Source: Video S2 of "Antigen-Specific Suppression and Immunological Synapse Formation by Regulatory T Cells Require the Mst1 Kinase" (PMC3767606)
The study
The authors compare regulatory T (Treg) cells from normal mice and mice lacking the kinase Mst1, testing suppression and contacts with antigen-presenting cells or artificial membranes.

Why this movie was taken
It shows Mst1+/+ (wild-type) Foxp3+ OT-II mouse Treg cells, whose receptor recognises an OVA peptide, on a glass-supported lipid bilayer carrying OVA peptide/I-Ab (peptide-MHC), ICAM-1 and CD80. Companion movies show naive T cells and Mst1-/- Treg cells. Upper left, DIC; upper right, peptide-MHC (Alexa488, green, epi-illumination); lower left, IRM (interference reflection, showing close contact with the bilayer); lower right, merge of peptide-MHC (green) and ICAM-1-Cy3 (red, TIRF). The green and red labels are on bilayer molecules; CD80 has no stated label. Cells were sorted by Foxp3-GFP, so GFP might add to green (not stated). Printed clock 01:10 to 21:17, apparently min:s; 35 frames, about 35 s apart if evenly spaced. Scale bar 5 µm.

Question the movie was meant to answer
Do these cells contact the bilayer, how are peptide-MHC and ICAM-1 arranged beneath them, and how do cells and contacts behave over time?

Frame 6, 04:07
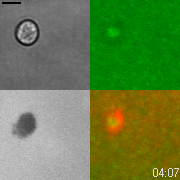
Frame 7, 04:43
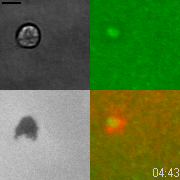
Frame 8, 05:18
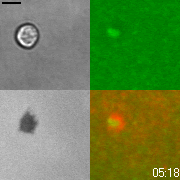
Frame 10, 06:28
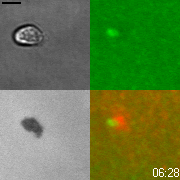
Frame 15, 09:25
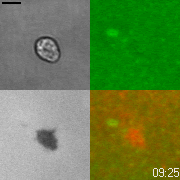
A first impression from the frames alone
The peptide-MHC cluster leaves the close-contact zone about two minutes before the cell leaves it. At 03:30-05:18 the cluster lies inside the dark IRM footprint. From about 06:28 it sits at or just outside the footprint's rear edge, although the cell body still lies over it until about 08:14 and its peptide-MHC signal stays high. The footprint shifts against a nearly stationary cluster, so a constant channel offset does not easily explain this. Inference: the membrane above the cluster may already have lifted, perhaps because receptor-bearing membrane had budded into the gap. Release would then begin before crawling, not be caused by it. A simpler reading is that the rear peeled off while receptors still held the ligand loosely.

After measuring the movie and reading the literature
Antigen cluster ends up at crawling cell's rear
In the one regulatory T cell filmed leaving its antigen cluster, the cluster stayed put and came to straddle the cell's rear edge; the apparent two-minute lead in losing close contact shrinks to about 40-60 s once a probable misalignment between image channels is corrected, although that correction is not certain.

The decisive test, bead registration of IRM and fluorescence, cannot be run; neither can receptor or membrane labelling. Everything below concerns one cell and one departure.

A T cell recognising antigen on a bilayer gathers peptide-MHC into a central cluster, which may be left when it crawls. The first reader saw this Treg's cluster leave the close-contact zone about two minutes before the cell left, and proposed that release precedes crawling.

Raw pixels agree: the cluster barely moves while overlap with the dark footprint falls from 1.0 at 03:30 to 0.42 at 06:28 and 0 at 08:14. The channels, however, appear offset. A weak dark residue remains in IRM beside the abandoned cluster, well above background, displaced by about 2.7 and 1.7 px. ICAM-1 needs a similar shift to match the footprint, whether the cell is stationary, leaving or returning. A constant offset does not create the separation, but advances it. With either correction the cluster is about 60% inside the footprint at 06:28-07:39, 18% at 08:14 and outside at 08:50. The half-loss lead over the cell outline falls from 88-129 s to 37-60 s, between one and two frames.

This is not secure. The offset seen in the naive-cell movie, if applied here, leaves the lead at 113-149 s. The residue marker assumes that residue and cluster coincide. Newer clusters at frames 26-27 fit the footprint worse after correction, and a frame 34 spot disagreed in y.

Rear retraction over a fixed cluster explains the sequence most simply. The peptide-MHC peak falls abruptly only as the body departs (25 units, other steps SD 3.6). Some evidence favours lifted membrane: IRM over the cluster is slightly lighter than equally deep footprint in 9 of 9 frames, unlike in the naive cell. But this clears the null in only 3 of 9, is at most 0.037 of background, and is present from 03:30, so it does not mark a release event. The rear edge is softer in two frames. Budding therefore remains possible, and untested.

The paper shows this cell in Fig 4B and describes symmetry breaking with a uropod, without timing or deposition. Receptor-bearing vesicles left by departing helper T cells and contact loss at budding ectosomes in CTLs are published. What is left is a Treg example of a known kind, with partial uncovering at the rear edge preceding departure by perhaps a minute. The claim that release begins before crawling, rather than with it, is not supported: elongation had begun by frames 9-10, at or before the half-covered stage.

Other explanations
A. Budding or lifting of membrane over the cluster before crawling (about 18%). For: residue left behind; slight lightening in 9 of 9 frames from 03:30, absent in the naive cell; rear IRM edge softer at the cluster in frames 11-12 (3.8-4.8 px on two of three rays, median 2.8-3.1); ectosome budding separates membranes in CTLs. Against: lightening is small (at most 0.037 against a cell-background contrast of about 0.6), clear of null in only 3 of 9 frames, and predates uncovering by minutes; the compared naive movie has half the IRM contrast; no receptor or membrane label.
B. The reader's near-two-minute lead is true because the offset estimates are wrong (about 10%, compatible with plain peeling). For: raw and S1 offsets. Against: the two within-movie estimates.
C. Channel timing in a moving cell (about 2%). Against: same offset when stationary, outbound and returning.
D. Foxp3-GFP in green: rejected; the cluster remains without the cell and green under the footprint is below background (-0.6 to -15).

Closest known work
Nearest: PMC6748831 (opened): helper T cells that break symmetry on bilayers leave trails of receptor-bearing synaptic ectosomes, partly dragged as they are left. Same: ligand/receptor material at the rear of a departing T cell. Differs: human helper cells, anti-CD3 Fab; IRM loss not timed in passages read.
PMC7614748 (opened): tight contact is lost where ectosomes bud in CTLs, proposed to start detachment; this is the reader's mechanism, by electron tomography.
PMC7049817 (opened): naive synapses polarise before motility resumes; not about the ligand cluster.
PMC4740375 (opened): review including Treg synapses; no such deposit in passages read.
PMC3949170 (recalled original microvesicle paper): not available.
Left as new: one Treg in which partial IRM uncovering of the cluster precedes body departure by roughly 1-2 frames.

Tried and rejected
First DIC mask failed on several frames; a smoothed outline was used instead, and includes halo, hence the erosion range. DIC-IRM registration from ring centres scattered by +/-2 px. Late green smears as landmarks: frame 34 disagreed in y, frames 33 and 35 had no significant IRM spot. Video S1 offset (3,0; r 0.76) disagrees in x with this movie; Video S3 uninformative (r 0.15). My first-draft statement that no lightening occurs over the cluster was tested and withdrawn: no bright hole, but slight lightening. Later clusters as independent departures: too fragmented.

